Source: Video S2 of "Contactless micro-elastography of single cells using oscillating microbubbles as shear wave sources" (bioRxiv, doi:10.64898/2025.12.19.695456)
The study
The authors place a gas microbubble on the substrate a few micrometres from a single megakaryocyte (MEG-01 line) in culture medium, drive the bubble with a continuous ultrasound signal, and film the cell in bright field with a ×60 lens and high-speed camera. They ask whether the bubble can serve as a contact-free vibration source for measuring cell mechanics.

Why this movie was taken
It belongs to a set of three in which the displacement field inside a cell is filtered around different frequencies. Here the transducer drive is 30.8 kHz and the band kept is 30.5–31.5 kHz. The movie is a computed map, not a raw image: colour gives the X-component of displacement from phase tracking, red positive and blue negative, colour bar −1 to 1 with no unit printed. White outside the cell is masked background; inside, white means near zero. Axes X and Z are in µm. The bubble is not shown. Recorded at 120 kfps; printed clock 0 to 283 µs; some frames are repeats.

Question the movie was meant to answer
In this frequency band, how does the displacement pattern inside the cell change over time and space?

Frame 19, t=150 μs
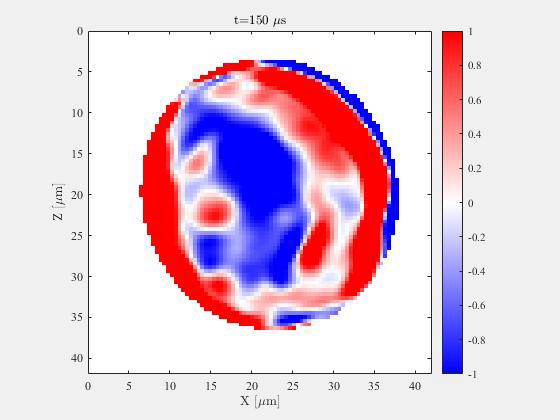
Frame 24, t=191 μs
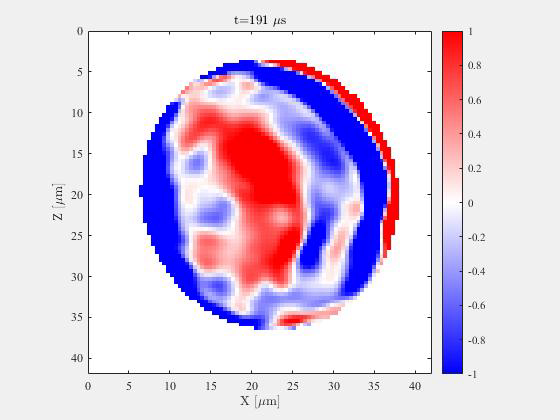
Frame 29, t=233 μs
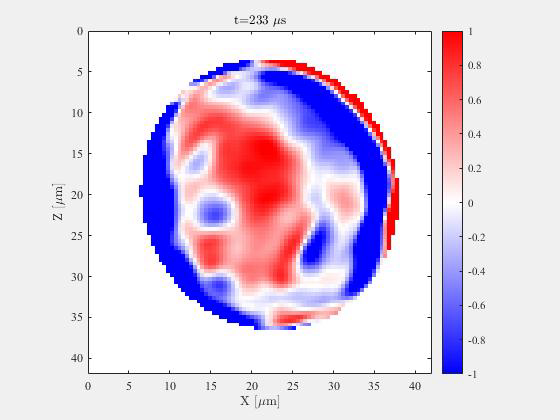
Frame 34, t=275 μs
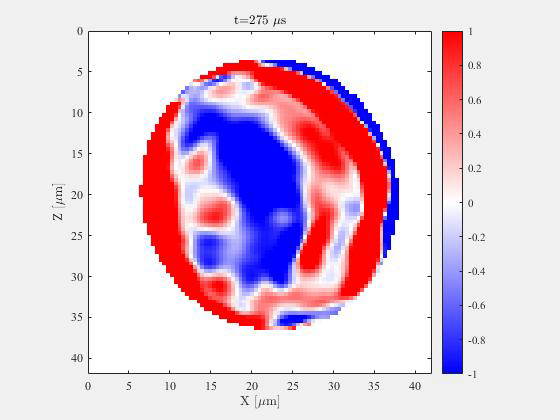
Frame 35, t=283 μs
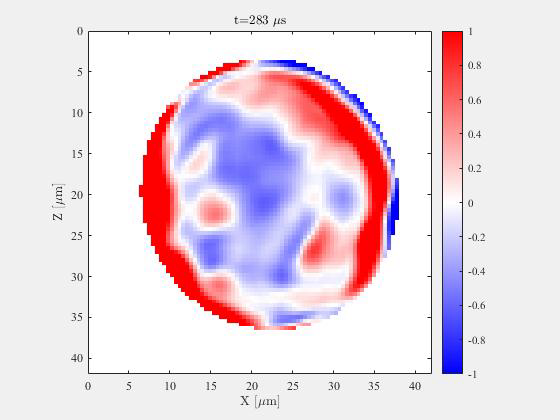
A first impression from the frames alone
Vibration phase appears to wind through a full turn around one point, like a wave dislocation inside the cell. Seen: four neighbouring patches take turns. The strip at X≈28, Z≈25–27 opposes the centre. Tissue at X≈30–31, Z≈27 leads the centre by up to about a quarter cycle. Tissue at X≈32–33, Z≈21 roughly follows the centre. The patch at X≈31, Z≈20 lags the centre by up to about a quarter cycle. In frames 26→27, 28→29 and 30→31, a patch of one sign sits low (Z≈27) and one frame later a patch of that sign sits higher (Z≈20). Frames 2, 10 and 12 show the same opposite quarter-cycle signs at Z≈20 and Z≈27. Inference: read in order, the phases run 180°, +90°, 0°, −90° and back to 180°, so the loop would enclose a null near X≈30, Z≈23–24. The notes call these patches early or late but do not join them into a loop. A standing pattern alone cannot do this; it needs a second component out of step with it, so local energy flow could circulate here. Such nulls arise generically when two fields overlap, and noise or tracking error where amplitude is low could also make one.

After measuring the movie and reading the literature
One ordinary phase whirl in a vibrating cell
In the filtered 30.8 kHz map of one cell, the timing of vibration does run through a full cycle around a point near one side, but it is one of nine such points where a weak out-of-step signal crosses the quiet lines of a strong standing pattern, and it does not show that energy circulates there.

The cell is shaken by a nearby bubble, and this movie keeps only motion near the drive frequency. The first reader noticed four neighbouring patches taking turns on the high-X side and proposed that the timing winds through a full cycle around one point.

First, what could not be tested. There is one cell, one recording, one displacement component and no unshaken control, so no physical energy flow can be shown.

The winding itself is there. With colours turned back into numbers and amplitude and phase fitted over all 100 frames, the patches sit at 174, 78, -17 and -66 degrees relative to the centre. Small loops around (30.5, 23.5) sum to 360 degrees; loops round the cell centre sum to zero. It recurs in 4 of 4 frame subsets and survives changes of clip level and frequency. Loops of 4 µm return to zero because an opposite partner is enclosed, and smoothing by 1 µm removes it. The robustness means less than it seems: with a 1 kHz band and 0.82 ms of film there is about one independent measurement.

The point is not special. One standing pattern holds 97.6% of the fitted energy inside the cell; the out-of-step 2.4% dominates only in low-amplitude places, about a tenth of the area. It is one of nine such points. Neither of the other two movies shows it with the same sign; they hold 10 and 20 of their own.

How expected is it? Random out-of-step maps place a point in the same box in 60-100% of runs, and in 58-75% of runs with nine or fewer points. But the simplest random model fails: at matched smoothness it gives about twenty points, and nine or fewer in only 0.2% of runs. The weak map is therefore linked in some way to the strong one. A smooth phase tilt explains just 18% of it.

The cause is untested. Displacement is inferred from bright-field image phase, and the in-phase 30.8 kHz pattern resembles the 15.5 kHz one (0.78 against 0.54 for shifted maps), though the out-of-step map does so only weakly and the 46 kHz map not at all. Tracking error, defocus, noise and a damped travelling wave all remain possible.

The paper calls the 30 kHz field stationary and shows averages, a snapshot and one trace; none of its figures or supplements mentions phase winding. Such singularities are known in all waves, and nulls are a known nuisance in harmonic elastography. The map was read correctly; the feature is ordinary. The caution left is that local phase near quiet lines should not be read as propagation.

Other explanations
Origins of the quadrature part (these sit beneath the explanation above; all inferred, none tested directly):
1. Optical or tracking origin (about 50%). FOR: displacement comes from Hilbert-transform phase of bright-field images, which focus or brightness modulation or low texture could bias (inference); the in-phase maps at 30.8 and 15.5 kHz correlate 0.78 (shifted-map 95th percentile 0.54), so the pattern is tied to structure or texture; neighbouring rim bands have opposite sign. AGAINST: that test concerns the in-phase map; the 30.8 kHz quadrature map correlates only 0.24 (95th percentile 0.19) and 0.11 (0.28, not significant) with the S1 maps; in-phase vs 46 kHz is 0.16 (0.44, not significant).
2. Real second mechanical component, e.g. damped travelling wave on a standing mode (about 35%). FOR: stable, above residual, fewer points than independent noise would give. AGAINST: one component, no stress, not at other frequencies, smooth phase tilt explains only 18%.
3. Tracking noise passed by the narrow filter (about 15%). FOR: any filtered noise looks steady; about one independent sample. AGAINST: the paper's spectrum for this cell has a floor that looks close to zero beside the 30 kHz line (read by eye); point counts differ from independent noise. Not closed without an unshaken cell.
4. Clipping, colour decoding or repeated frames (<3%): rejected.

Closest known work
Nearest opened: PMC10507122 (Berry, The singularities of light; passages read): phase singularities are points in the plane with ±2π phase change and zero intensity, stable and natural, with similar ones in all waves, naming acoustic and elastic. Same: the object and its typicality. Differs: optics/theory. Left as new: only an instance in a filtered displacement map of one cell.
PMC11848577 (optical multifrequency time-harmonic elastography; passages read): standing-wave nodes and wave voids make single-frequency inversion unstable under noise; several frequencies mitigate. Same: nulls in optical harmonic elastography. Differs: tissue, no phase winding in the passages read.
PMC6814807 (reverberant 3D OCE; not opened, abstract opening only): diffuse fields used for elasticity mapping.
Searches listed no intracellular phase winding in the titles and openings shown; open papers only.

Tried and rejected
Clipping, fit frequency, drift, odd/even frames and repeats as causes: rejected. Time-block persistence as proof: rejected, the filter makes blocks dependent. Same point in S1/S3: not found with the same sign. Uniqueness: rejected, 1 of 9. My own first wording that the point is "almost automatic": withdrawn, because the independent-random model over-predicts points (9 or fewer in 0.2% at best match) and runs with 9 or fewer hit the box in 58-75%. First surrogate run failed on one missing pixel; its zeros are discarded. Low-to-high handover as travel: near antiphase at zero lag (-0.80) with peaks at several lags, so no direction of travel is established. Not testable: Z-component, unshaken cell, bubble position.

